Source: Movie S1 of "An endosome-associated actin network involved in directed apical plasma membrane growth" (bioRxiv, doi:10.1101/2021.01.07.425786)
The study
The authors film terminal cells of the tracheal (respiratory) system in living Drosophila embryos. Each cell elongates while its apical membrane grows inwards to form a subcellular tube. They test whether late endosomes and actin play a part in tube growth.

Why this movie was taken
It compares a control sibling cell (left, labelled Control) with a cell mutant for shrb (right, labelled shrb G5/O3), a loss-of-function condition chosen because it affects late endosome formation. Both cells express CD4::mIFP under btl-gal4, a transmembrane marker that labels the plasma membrane, including that of the subcellular tube, and late endosomes. The signal is shown in inverted grey, so darker means more marker. Live imaging used a Zeiss LSM 880 in Airyscan fast mode. The printed clock reads 0 min in the first usable frame and 38 min in the last; the frame interval is not stated. Scale bar 5 µm.

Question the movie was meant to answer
How do cell shape, the subcellular tube and the CD4-marked membranes develop over time in each cell, and do the two cells differ?

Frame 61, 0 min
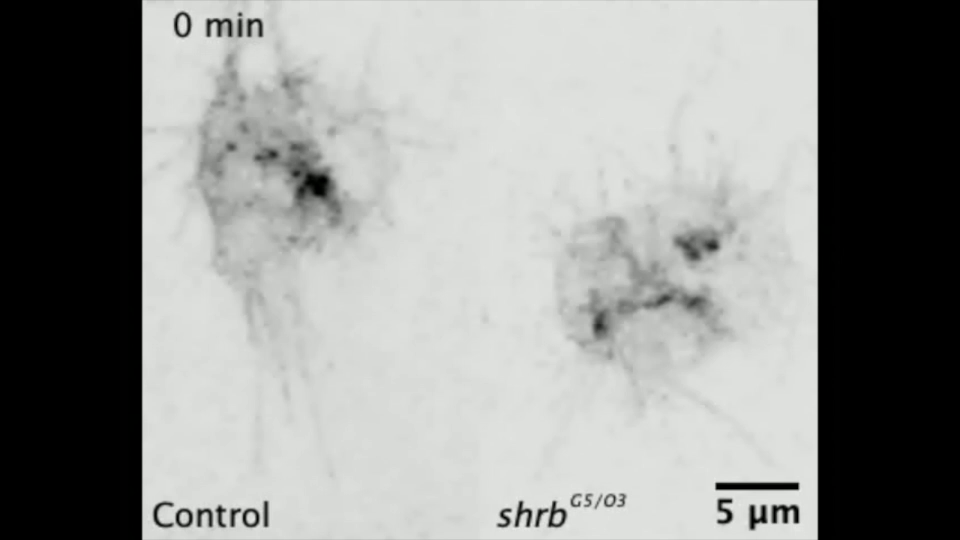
A tracheal terminal cell builds a gas-conducting tube inside its own cytoplasm. From other work, FGF (Branchless) draws out its basal side, which explores with filopodia, while the apical membrane at its junction with the stalk grows inward behind the advancing tip. Both surfaces need membrane, and late endosomes are candidates for sorting it or organising actin around the tube. Shrub is the fly Snf7/Vps32, the ESCRT-III subunit whose filaments pinch vesicles into maturing endosomes. In other shrb terminal cells the basal membrane grew poorly and CD4 piled up inside (PMC7429744). The experiment asks how cell and tube growth change.

At 0 min both cells seem to be at an early stage, with no long tube inside either. The control is already polarised: its body tapers into a bundle of filopodia over 10 µm long, with shorter ones on its flanks. CD4 sits in a dense mass at one side, where a paler lobe adjoins, with separate puncta nearby. The mass is probably apical membrane at the stalk junction, plus late endosomes, which this single marker cannot tell apart. The shrb cell is rounder, with thin filopodia on several sides, so this mutant cell can still protrude. Its CD4 membranes form an irregular, branching band and a separate clump, consistent with misshapen endosomes, though a misplaced apical membrane could look similar.

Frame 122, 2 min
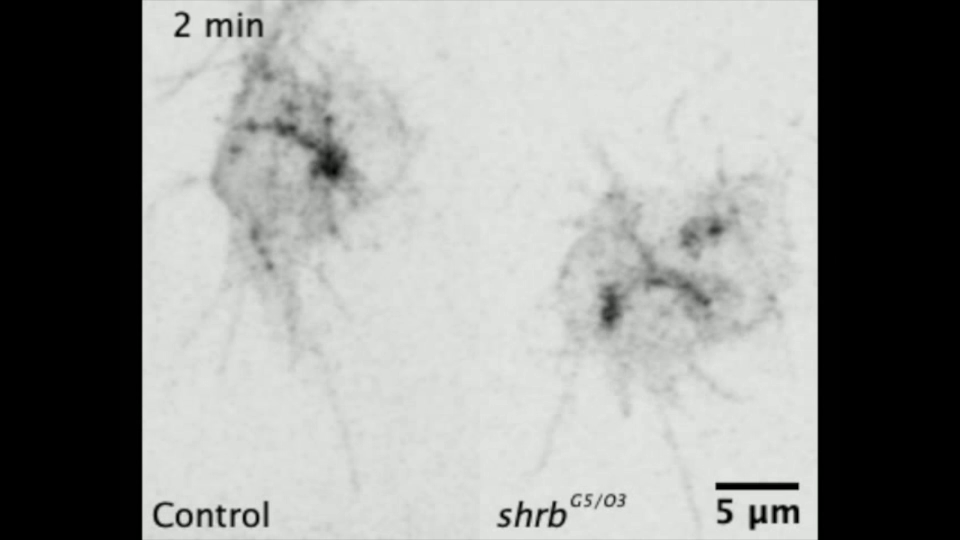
The control cell's apical compartment is taking on a linear form. The CD4 puncta that lay in a loose row beside the dense mass are now joined to it by a thin, nearly continuous line about 6 µm long, crossing the cell body. This could be apical membrane beginning to form a tube, or endosomes lined up on a cytoskeletal track. It runs across the cell rather than into the leading taper, so I would not yet call it an advancing tube, and a small focus change could have revealed it. A few puncta now also sit in a row at the base of the leading protrusions, consistent with endosomes moving there.

In the shrb cell, the irregular band has resolved into a smoother central arc and a compact, separate clump. Its CD4 compartments therefore still remodel without Shrub. Filopodia have changed in both cells within two minutes, and the mutant's longest now point the same way as the control's, so its protrusive activity looks intact.

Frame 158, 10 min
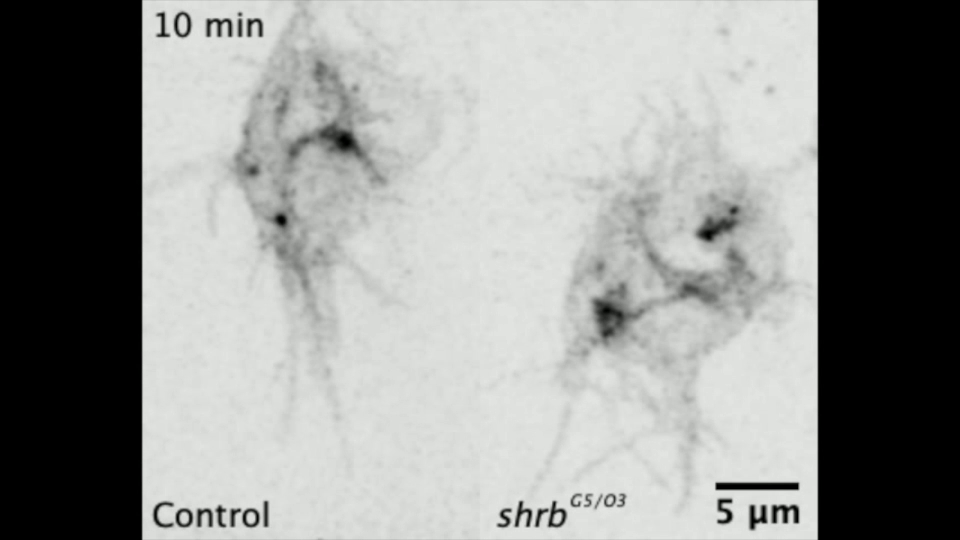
The control cell's apical compartment is probably starting to extend as a tube. Its CD4-marked strand breaks into puncta at 4 min, re-forms by 6 min, and by 10 min is a smooth arc bending toward the leading protrusions. Its recurrence and new direction make nascent tube more likely than I allowed at 2 min, though endosomes on a track still fit. A second arm, clear from about 4 min, runs from the dense mass the other way into the paler lobe. Because btl-gal4 labels all tracheal cells, this is probably the neighbouring stalk cell's apical membrane, which would put the dense mass at the junction where the terminal cell's tube begins. One bright punctum now sits near the base of the leading bundle, probably a late endosome, while the cell body narrows toward that end.

In the shrb cell, a thin strand joins the clump on the leading side to the central arc from about 4 min and persists. CD4 membranes thus form a branched network curving around paler, rounded regions, perhaps nuclei or vacuoles, while another clump stays separate. By 8 min the cell has also put out a thicker protrusion bearing side filopodia, so outgrowth continues in this mutant cell, while its internal membrane lacks a single axis.

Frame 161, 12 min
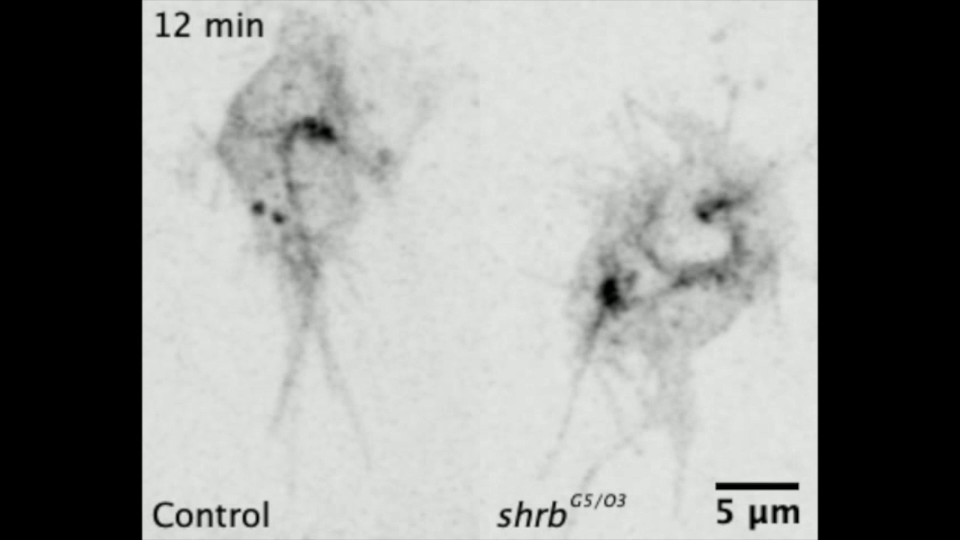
The control cell's tube now appears to be growing along the cell's axis. The CD4-marked arc turns sharply from the dense mass and runs about 5 µm toward the leading protrusions, almost reaching their base. That continuity and direction favour nascent apical membrane over a chance line of endosomes, although one marker cannot settle it. Two puncta, probably late endosomes, now sit side by side near its front. One may be the punctum that lay farther back at 10 min, which would mean about 2 µm of travel in two minutes. The opposite arm has faded, leaving a faint patch at its end.

In the shrb cell, the leading clump has condensed and tapers into the base of a long protrusion, so CD4 membrane can reach the leading side without Shrub. Its strand to the central arc is weaker, while the arc now curves almost to the formerly separate clump, nearly enclosing a pale region. These membranes are remodelling without settling into one axial tube.

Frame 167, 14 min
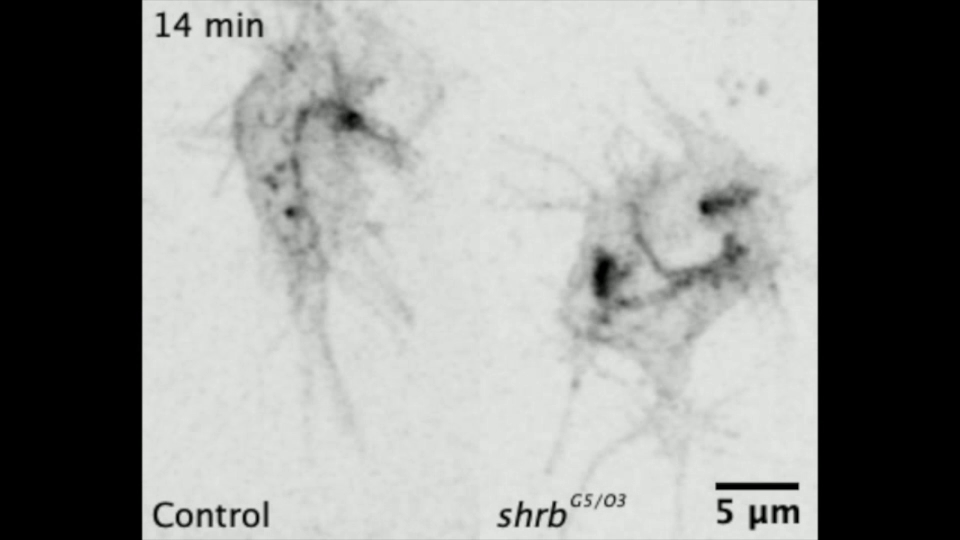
The control cell's presumptive tube keeps its axial course while the compartments around it rearrange. The CD4-marked arc still runs from the dense mass toward the leading end, with a short faint gap midway, so it has persisted rather than clearly lengthened. One bright punctum now sits beside its front and several weaker ones lie behind. The pair from 12 min may have moved or dispersed, and such mobility fits late endosomes, although two minutes is too long to track identities. Just ahead, membrane outlines a loop about 2 µm wide, possibly a vacuole or folded membrane. The opposite arm is distinct again, so its fading at 12 min was probably a focus change rather than loss.

In the shrb cell, the arc and the separate clump have pulled apart, and the leading clump no longer tapers into a protrusion, so both contacts were transient. The main protrusion now radiates fine filopodia and others emerge at the rear: exploration continues while the internal membranes remain divided and non-axial.

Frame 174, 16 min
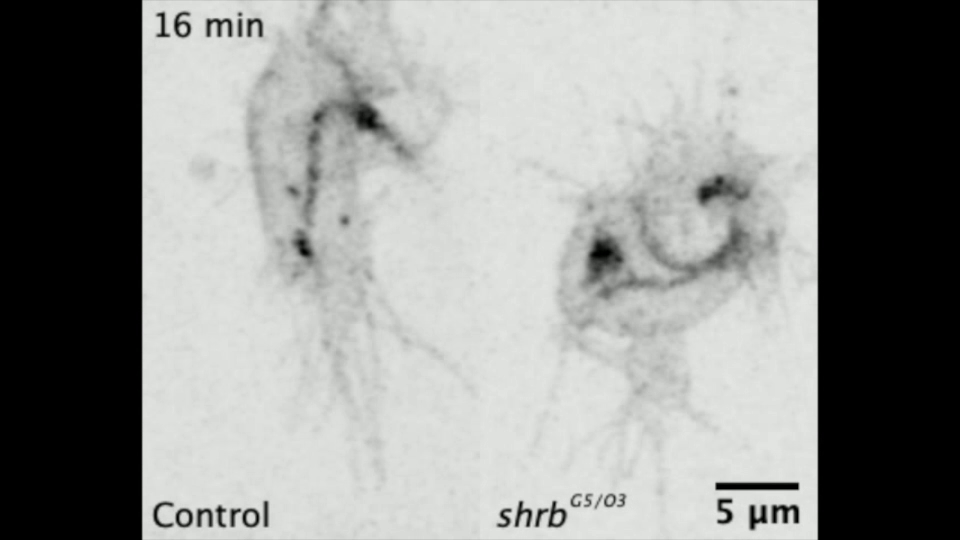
The control cell's tube has probably lengthened toward the leading end. The CD4-marked arc now runs from its bend as a nearly straight, beaded line without the gap seen at 14 min, reaching about 3 µm farther. It ends at or beside a bright, two-lobed compartment, probably clustered late endosomes, near the base of the filopodia. That placement fits endosomes accompanying the tube tip, though some of the line could still be endosomes in a row. The membrane loop ahead is gone, having collapsed, moved or left focus, and the filopodia now fan more widely.

In the shrb cell, the arc has smoothed into a cup around a round, pale region over 5 µm wide. That size suits a nucleus, around which the membrane may be wrapping. The strand beneath it, running to the leading clump, has sharpened, so this connection persists, but both clumps remain. The main protrusion has broadened and its tip splays into filopodia without reaching farther, so the cell keeps exploring while no axial tube enters that protrusion.

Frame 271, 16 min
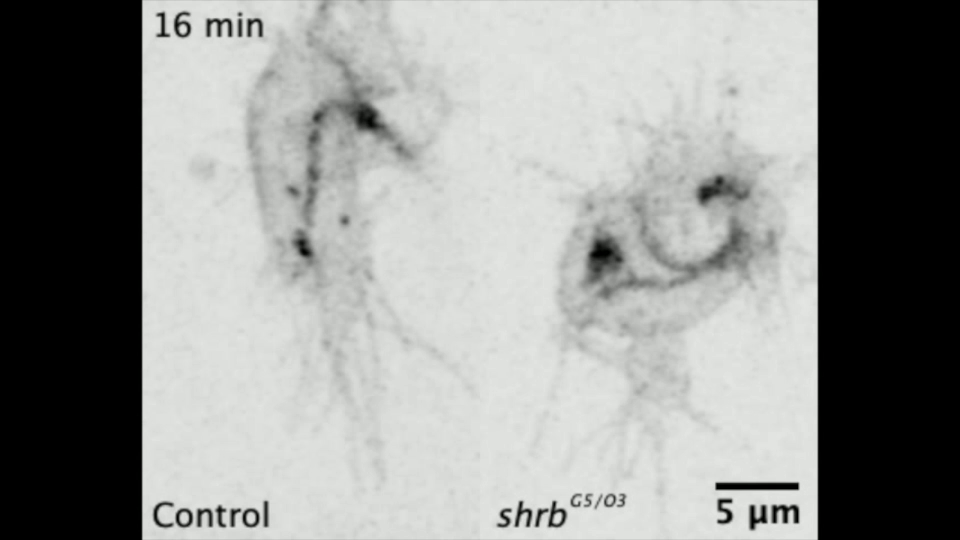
Neither cell changes, because the movie holds on the 16 min time point and no biological time passes. The stillness therefore says nothing about a pause in tube growth or endosome movement.

For most of this hold the authors place an asterisk in each cell, beside the control's two-lobed compartment at the front of its presumptive tube and beside the mutant's leading clump. The movie does not yet define the mark, so it could point to the tube's front or to the CD4 body next to it. Either way, the pairing makes the mutant's strand, which runs under the cup to the leading clump, the best counterpart of the control's tube. If so, the control carries a compact endosome cluster near its tube tip, while the shrb cell's tube runs sideways to a larger, irregular mass. In other shrb terminal cells such CD4 masses lacked a plasma membrane marker, as expected of endosomal membrane rather than overgrown tube (PMC7429744), but CD4 alone cannot confirm this here.

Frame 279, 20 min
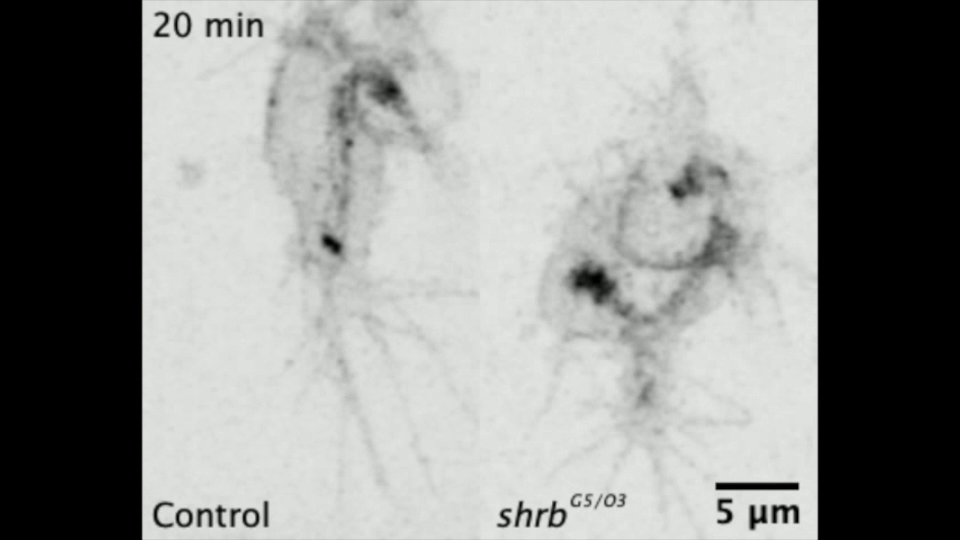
The control cell's tube lengthens mainly as its base shifts rearward, while endosomes gather at its front. From bend to tip the CD4-marked line has grown from about 8 to 10 µm, but the tip and its endosomes hold their place while the bend and dense mass move back by up to 2 µm. The rear third of the line resolves into two parallel lines by 20 min, as expected of apical membrane on either side of a lumen, although folds or the cell's edge could also give this. The three puncta near the tip at 18 min give way to one compact body, probably by clustering or fusion, while filopodia fan out ahead.

In the shrb cell, the strand between clump and arc bows toward the main protrusion and becomes a V with its apex at the protrusion's base. The protrusion narrows into a stalk that now holds a CD4 patch. Internal membrane is therefore being drawn or growing along the outgrowth axis, so my "non-axial" description now looks too strong. The large clump stays at one side, joined to the V rather than leading it.

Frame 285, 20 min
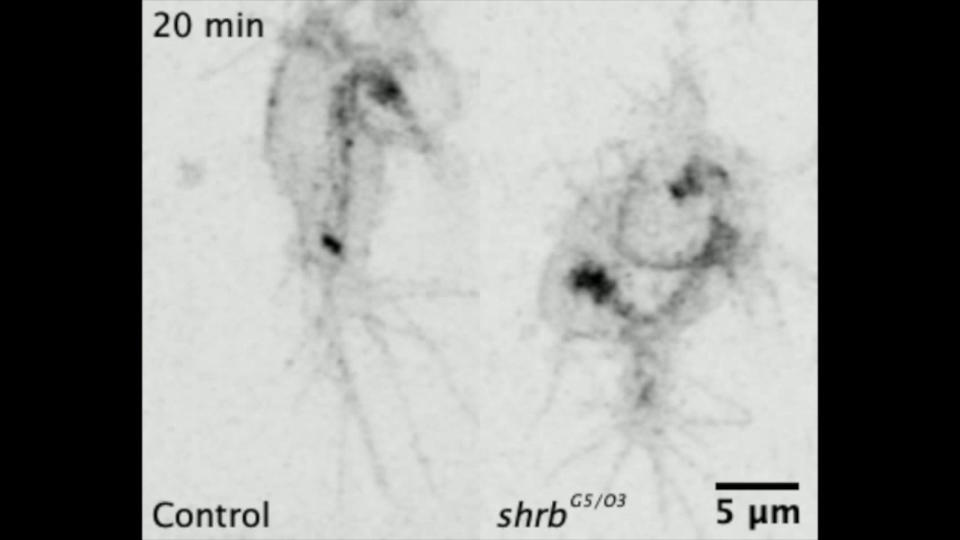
Neither cell changes, because the movie holds on the 20 min time point again and no biological time passes. The stillness is therefore no evidence of a pause in tube growth, endosome movement or filopodial activity.

The held image does allow a comparison of the two cells at the same time point. The control keeps its brightest CD4 compartment as a single compact body, about 1.5 µm long, at the front of the double-lined presumptive tube. The shrb cell's leading clump is about twice as long, ragged in outline, and sits to one side, where it runs into one limb of the V. A swollen, poorly resolved endosome is what loss of ESCRT-III would probably produce, but tangled apical membrane could look the same with this marker.

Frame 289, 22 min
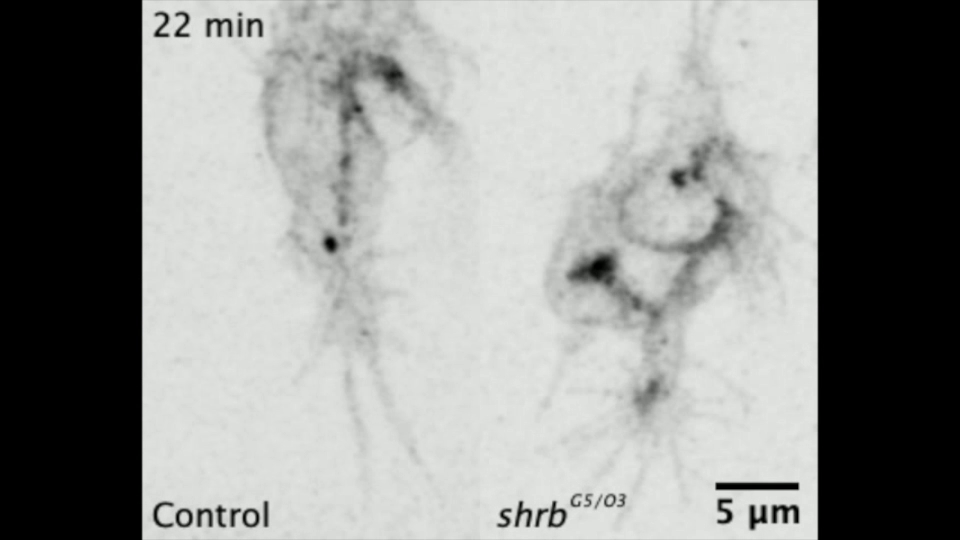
The control cell maintains its tube and consolidates its leading endosome more than it extends. The CD4-marked line is still about 10 µm long, while the compact body, probably a late endosome, rounds up to about 1 µm and stays just ahead of its end. That persistence suggests the endosome is held near the tip rather than passing through. The two parallel lines now appear as one beaded line, so the lumen I inferred at 20 min is less secure; a narrow tube or a focus shift could explain this. The side filopodia give way to a mostly forward-directed bundle, with two long ones.

In the shrb cell, the V's limbs sharpen but its apex does not advance into the stalk. The CD4 patch at the stalk's tip becomes denser, with only sparse puncta between, so membrane has accumulated there without a visible continuous tube behind it. The large clump reshapes into a wedge, still off to one side, and filopodia radiate vigorously around the tip patch, so protrusion continues without Shrub.

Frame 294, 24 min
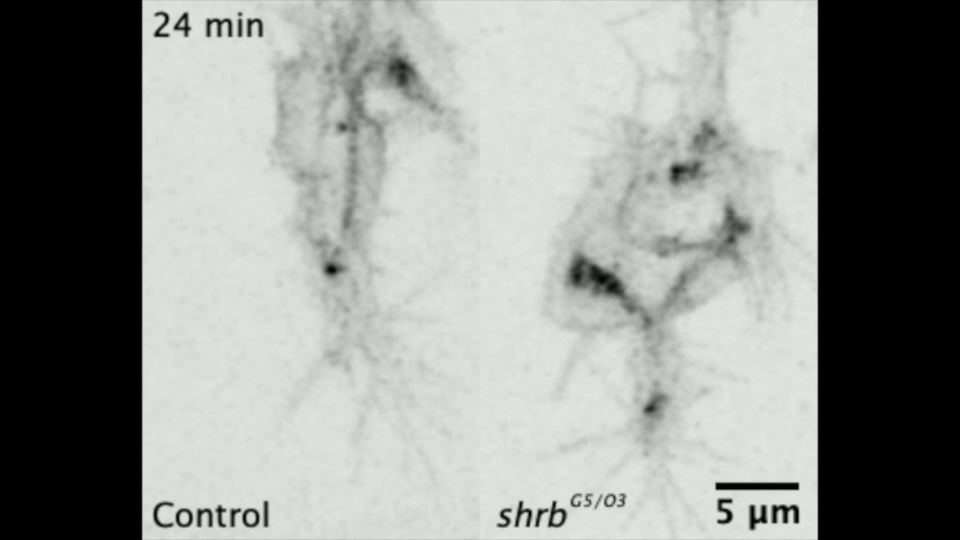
The control cell's leading endosome advances about 1.5 µm, slightly ahead of the tube. The compact CD4 body now sits farther forward, while the tube behind becomes a smoother, more continuous line whose end moves less, so the gap between them widens. The endosome therefore travels with the growth front but is probably not fixed to the tube tip, as I suggested at 22 min; transport along cytoskeletal tracks would allow this. The cell's leading region also lengthens, and its forward bundle gives way to a broad fan of filopodia.

In the shrb cell, the wedge-shaped clump stretches into a mottled body over 3 µm long that tapers without a break into one limb of the V. This suggests several packed compartments or folds continuous with, or pressed against, presumptive apical membrane. The cup flattens and thickens at one end but still rings a pale space, so a nucleus or vacuole inside it remains likely. At its rear the cell now meets a CD4-marked column about 2.5 µm wide, its own extension or a neighbouring tracheal cell. The V's apex barely advances and the tip patch compacts, with still no clear tube in the stalk.

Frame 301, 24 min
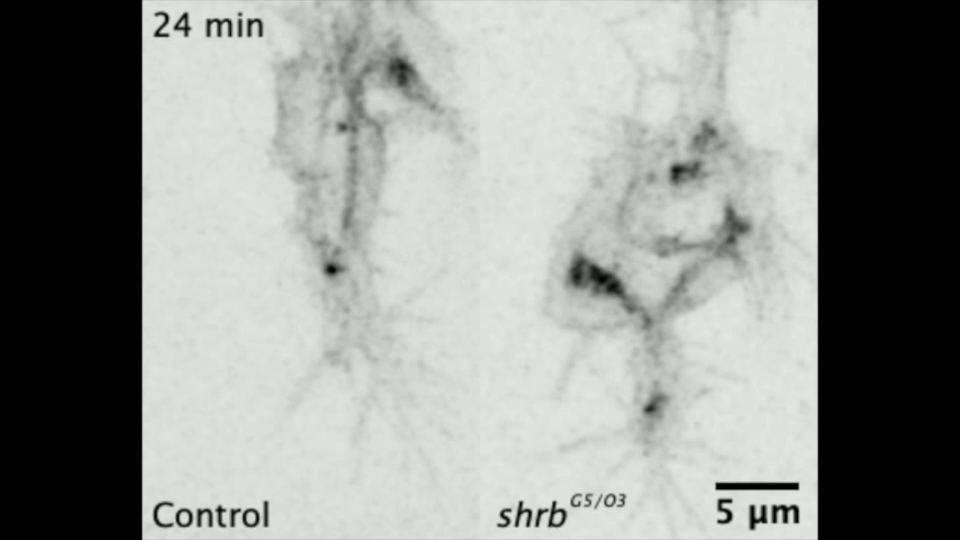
Neither cell changes, because the movie holds on the 24 min time point and no biological time passes. The stillness is not evidence of a pause in tube growth, endosome movement or filopodial activity.

The held image does refine my reading of the shrb cell. A faint CD4-marked line continues from the flattened arm around the far side of the pale region toward the separate clump, so membrane nearly encloses an oval space about 7 by 4.5 µm. That size suits a nucleus, though a vacuole could look the same without a nuclear marker. The large clump contains small pale gaps between dense bars, which fits packed, misshapen endosomes, as ESCRT-III loss would probably produce, but also fits folded apical membrane.

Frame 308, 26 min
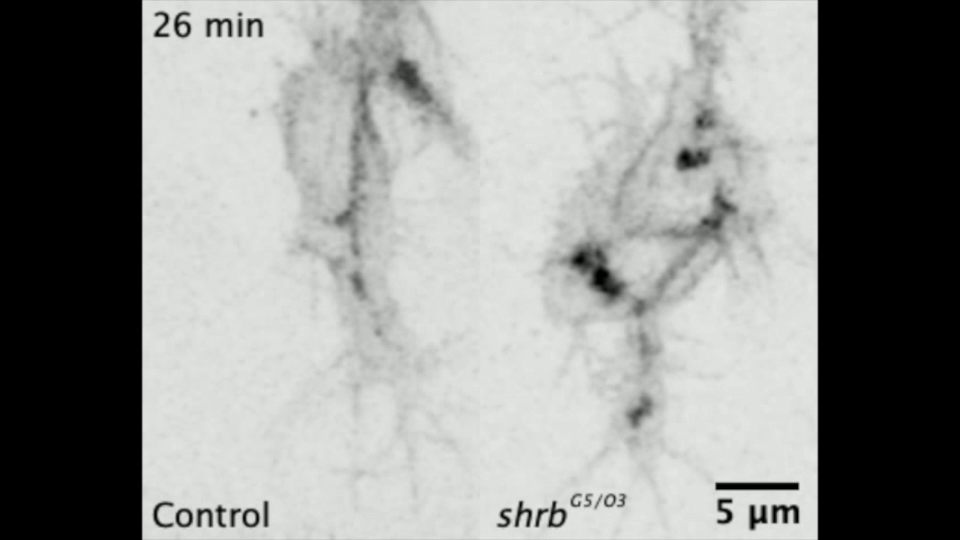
The control cell's tube has probably advanced, by between 1.5 and 4 µm depending on what counts as tube. The continuous CD4-marked line now runs for about 10 µm from its bend, crossing most of the gap seen at 24 min. The compact endosome is gone, and a fainter body stretched along the line lies just ahead of where it was, bringing the total to about 13 µm. The endosome may have elongated against the tube or moved out of focus, so the last part of the apparent gain could be endosomal membrane. A short spur midway along the line is probably another compartment touching it.

In the shrb cell, the large clump condenses into two dense lobes, with only a narrow link to the V's apex. The opposite limb now shows parallel lines, which fits apical membrane flanking a lumen, although the outermost line may be the cell edge. A faint strand about 3 µm long now leads from the apex into the stalk, stopping short of the tip patch. Membrane, perhaps tube, may therefore be entering the outgrowth in this mutant cell, while the clump stays behind at one side.

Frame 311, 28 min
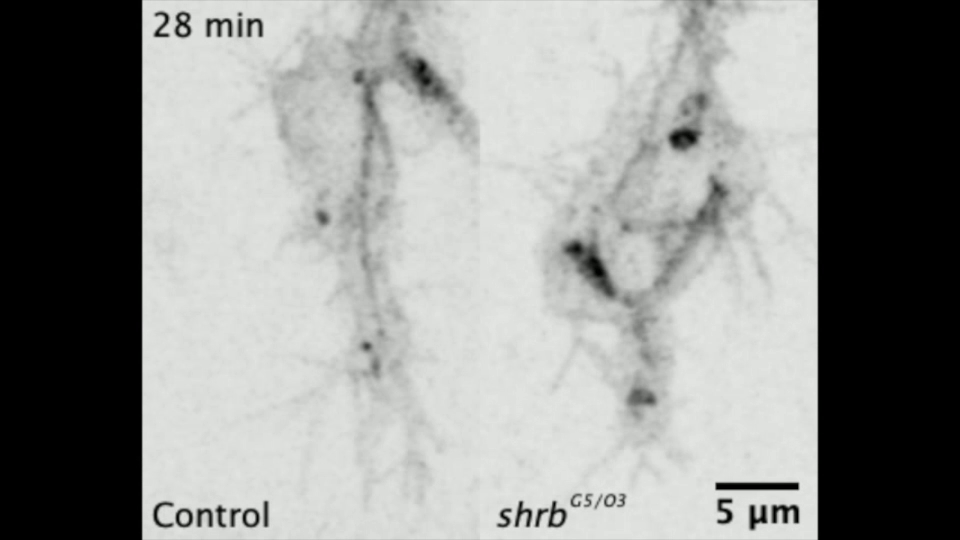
The control cell's tube keeps advancing, and its compartments move with it. The CD4-marked line is now thin, smooth and about 14 µm long from its bend, reaching nearly 4 µm farther forward than its continuous part at 26 min, so most of the earlier gain was probably real tube. The elongated body has gone from its side, and two small puncta lie about 4 µm farther forward, near the tube's end. They may be that endosome, split and transported, or different ones. The midway spur has also gone, while a punctum sits about 2.5 µm off the tube, suggesting that compartment detached. Beyond the dense mass, the opposite arm is now a straight rod leaving the field, as expected of the stalk's own tube.

In the shrb cell, the separate clump rounds into a body with a paler centre, as expected if cargo stays on an endosome's outer membrane when ESCRT-III cannot pinch it inward, though clustered vesicles could look similar. The large clump becomes a dense wedge joining the V's apex. The column at the cell's rear has widened to about 4.5 µm. The strand in the stalk reaches slightly farther but still stops short of the cap-shaped tip patch, which has slipped back a little.

